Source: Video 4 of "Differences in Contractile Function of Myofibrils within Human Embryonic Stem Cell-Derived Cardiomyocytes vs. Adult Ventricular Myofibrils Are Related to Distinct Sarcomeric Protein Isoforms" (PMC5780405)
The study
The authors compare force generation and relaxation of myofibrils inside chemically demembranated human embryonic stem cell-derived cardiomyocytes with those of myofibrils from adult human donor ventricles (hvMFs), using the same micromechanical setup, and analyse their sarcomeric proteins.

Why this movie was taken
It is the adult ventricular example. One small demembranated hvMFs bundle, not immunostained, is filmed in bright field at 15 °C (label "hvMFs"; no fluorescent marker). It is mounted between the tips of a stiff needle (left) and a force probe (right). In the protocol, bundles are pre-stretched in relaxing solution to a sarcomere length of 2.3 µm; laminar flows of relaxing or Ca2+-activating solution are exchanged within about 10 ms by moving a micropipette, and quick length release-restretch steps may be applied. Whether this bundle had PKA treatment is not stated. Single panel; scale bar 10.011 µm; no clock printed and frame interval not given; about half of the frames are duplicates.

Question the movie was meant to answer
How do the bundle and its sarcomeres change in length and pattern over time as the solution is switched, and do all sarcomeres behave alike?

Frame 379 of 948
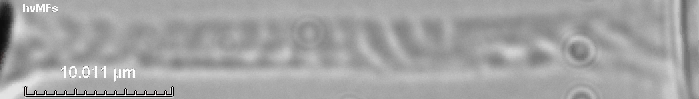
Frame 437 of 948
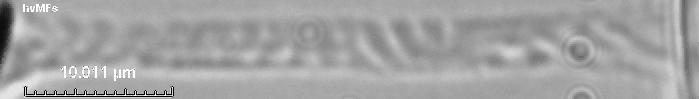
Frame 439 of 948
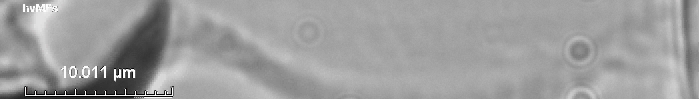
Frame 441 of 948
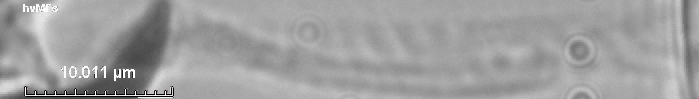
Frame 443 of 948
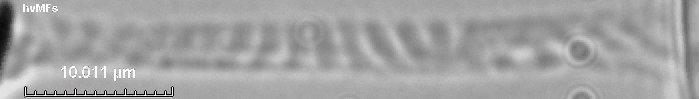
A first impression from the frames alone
The sarcomeres that keep their I-bands during contraction are the ones that relax first. Seen: on both plateaus (frames 379-437 and 563-784) only about three or four mid-bundle stripes stay sharp while both flanks blur. At frame 801 the first wide, clear I-bands appear in this same zone, and flanking sarcomeres follow at frames 811-841. Established: relaxing myofibrils can begin to lengthen at their mechanically weakest sarcomeres. Inference: the preserved I-bands may mark sarcomeres that shortened less or stayed more uniform, so the starting point of relaxation could be readable from the plateau pattern before Ca2+ is removed. This refines the notes, which contrasted the middle with the weak ends. Better register alone could also make this zone both sharper and the first to be seen opening.

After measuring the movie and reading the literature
Heart fibre relaxation starts mid-bundle and spreads
In one filmed relaxation of one human heart-muscle bundle, a contractile unit near the middle that had barely shortened stretched first and its neighbours followed outward, but other units that had also barely shortened did not go early, so the look of the contracted bundle did not by itself tell where relaxation would start.

The deciding test is missing. One bundle and one relaxation cannot show whether the same sarcomere always leads, and Videos 2 and 3 lack the resolution. The test that could be run, whether plateau length predicts early opening, went against the idea.

What is seen is nevertheless clear. During full activation a few mid-bundle I-bands stay sharp while the flanks blur; in the lowest strip the sharp bands lie further left. In the upper strips the visible sarcomeres sit near 1.9-2.2 µm, against 1.56 µm for the left flank and 1.5-1.6 µm for the right. So in those strips preserved I-bands do mark sarcomeres that shortened less.

Solution exchange appears as a tiny rigid shift at frame 785. In 5 of 5 strips, which are not independent, the first or tied-first sarcomere to lengthen lies between x 334 and 399, at frames 789-793; two strips are ties. In 5 of 5 it overshoots to 2.37-2.51 µm. The flanks are carried outward as blocks, then lengthen in turn, leftward at about 4.6 frames per sarcomere, roughly 0.1 s on an inferred clock. Synthetic openings placed in sharp and blurred zones were located equally well, so visibility does not explain the order.

What fails is the forecast. Of intervals at least 1.89 µm long at the plateau 8 of 28 opened by frame 793, against 4 of 18 shorter ones (tallied). Long end sarcomeres opened late or never. The third visible sarcomere opened after the left flank in 2 of 2 upper strips. Contrast correlates with opening time at p < 0.05 in only 2 of 5 strips and hardly at all once distance is allowed for.

Two rivals stay open. The site may simply be mid-length. And in the first moving activation frame the strain was largest just left of the relaxation origin in 5 of 5 strips. Dust lies there, but a small mid-first solution arrival is not excluded for the left flank's 2-4 frame lag; it cannot explain the right flank's much longer lag.

Mechanical weakness of the leading sarcomere, pulling by its neighbours, and any causal role of its small shortening are untested.

The source paper names sequential sarcomere lengthening in Videos 2-4; Figs 1 and 4 plot force and group kinetics only. The nearest paper opened already attributes fast relaxation to a few weaker sarcomeres giving. What is left is a measured example in one human bundle and a negative result for the predictor.

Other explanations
1. Geometry: the opening starts mid-length for reasons unrelated to plateau length. For: distance from x~377 tracks I-band timing far better than contrast (pooled rho 0.90 against -0.43), and long end sarcomeres did not lead. Against: x~377 was chosen after seeing the origin, so this describes a wave and not its cause. Likelihood 0.4 for the choice of site; not excluded.

2. Solution reaches the middle first. For, and not reported before: in the first moving activation frame (53), shortening strain is larger at x 240-350 than at 350-460 in 5 of 5 strips, and there it is also the largest of four zones in 5 of 5. That zone contains the dust ring and lies beside the relaxation origin. Against: motion was already present along the bundle at 53, so any activation lag is under about 2 frames; exchange is ~10 ms by the supplement; the right flank lags by about 15-20 frames. The left flank lags by only 2-4 frames, so a small solution delay is NOT excluded there. Likelihood 0.12.

3. Sharper stripes are merely easier to see opening. For: contrast is part of the cue. Against: a synthetic 2.7 px opening at six sites, blurred flanks included, was located within 10 px in all 30 strip-site cases, and flanks move outward as blocks. Likelihood 0.07.

4. Mistracked flank bands. True of individual intervals near dust; it weakens the length-onset counts in both directions. The first opener overshoots and is well tracked in 5 of 5 strips.

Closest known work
Nearest opened: PMC7932984, a review: fast myofibril relaxation begins when a few mechanically weaker sarcomeres rapidly lengthen ('give') and is then dominated by inter-sarcomere dynamics. Same phenomenon. Left as new here: only the measured site, order, overshoot and plateau lengths in this one human ventricular bundle, and the negative result that plateau length did not predict early opening.

PMC5780405 (source, opened): names sequential lengthening in Videos 2-4, unmeasured in what was read.

PMC13574337 (opened): overshoot ('popping') mostly at the end of contraction in hiPSC cardiomyocytes while neighbours contract or relax; largely stochastic, which speaks against a fixed readable site. Different preparation.

PMC6597731 (opened): model in which one lengthening sarcomere drives its neighbour; theory, centred on SPOC.

PMC10808998 (opened): rabbit psoas sarcomere lengths are non-random over repeated activations; steady states only.

PMC9092595 and PMC8553709 (opened by keyword): no such test in the passages read.

Not read: Stehle, Krüger & Pfitzer 2002 and Telley et al. 2006, cited by the above and probably closest. Searches did not return them; two guessed ids were not in the open collection.

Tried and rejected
An early mid-zone pixel change at 785 is mainly a ~0.3 px shift of nearly the whole image at the solution switch. Onset 785 for interval 298-329 is dust. Plateau contrast as a graded predictor failed once distance was allowed for. Plateau length as a predictor failed over all intervals (8 of 28 against 4 of 18). My earlier statement that activation gave no sign of the middle going first was too strong: a check shows the largest first-frame strain at x 240-350 in 5 of 5 strips. Videos 2 and 3 could not resolve the question. One script crashed and was rerun.

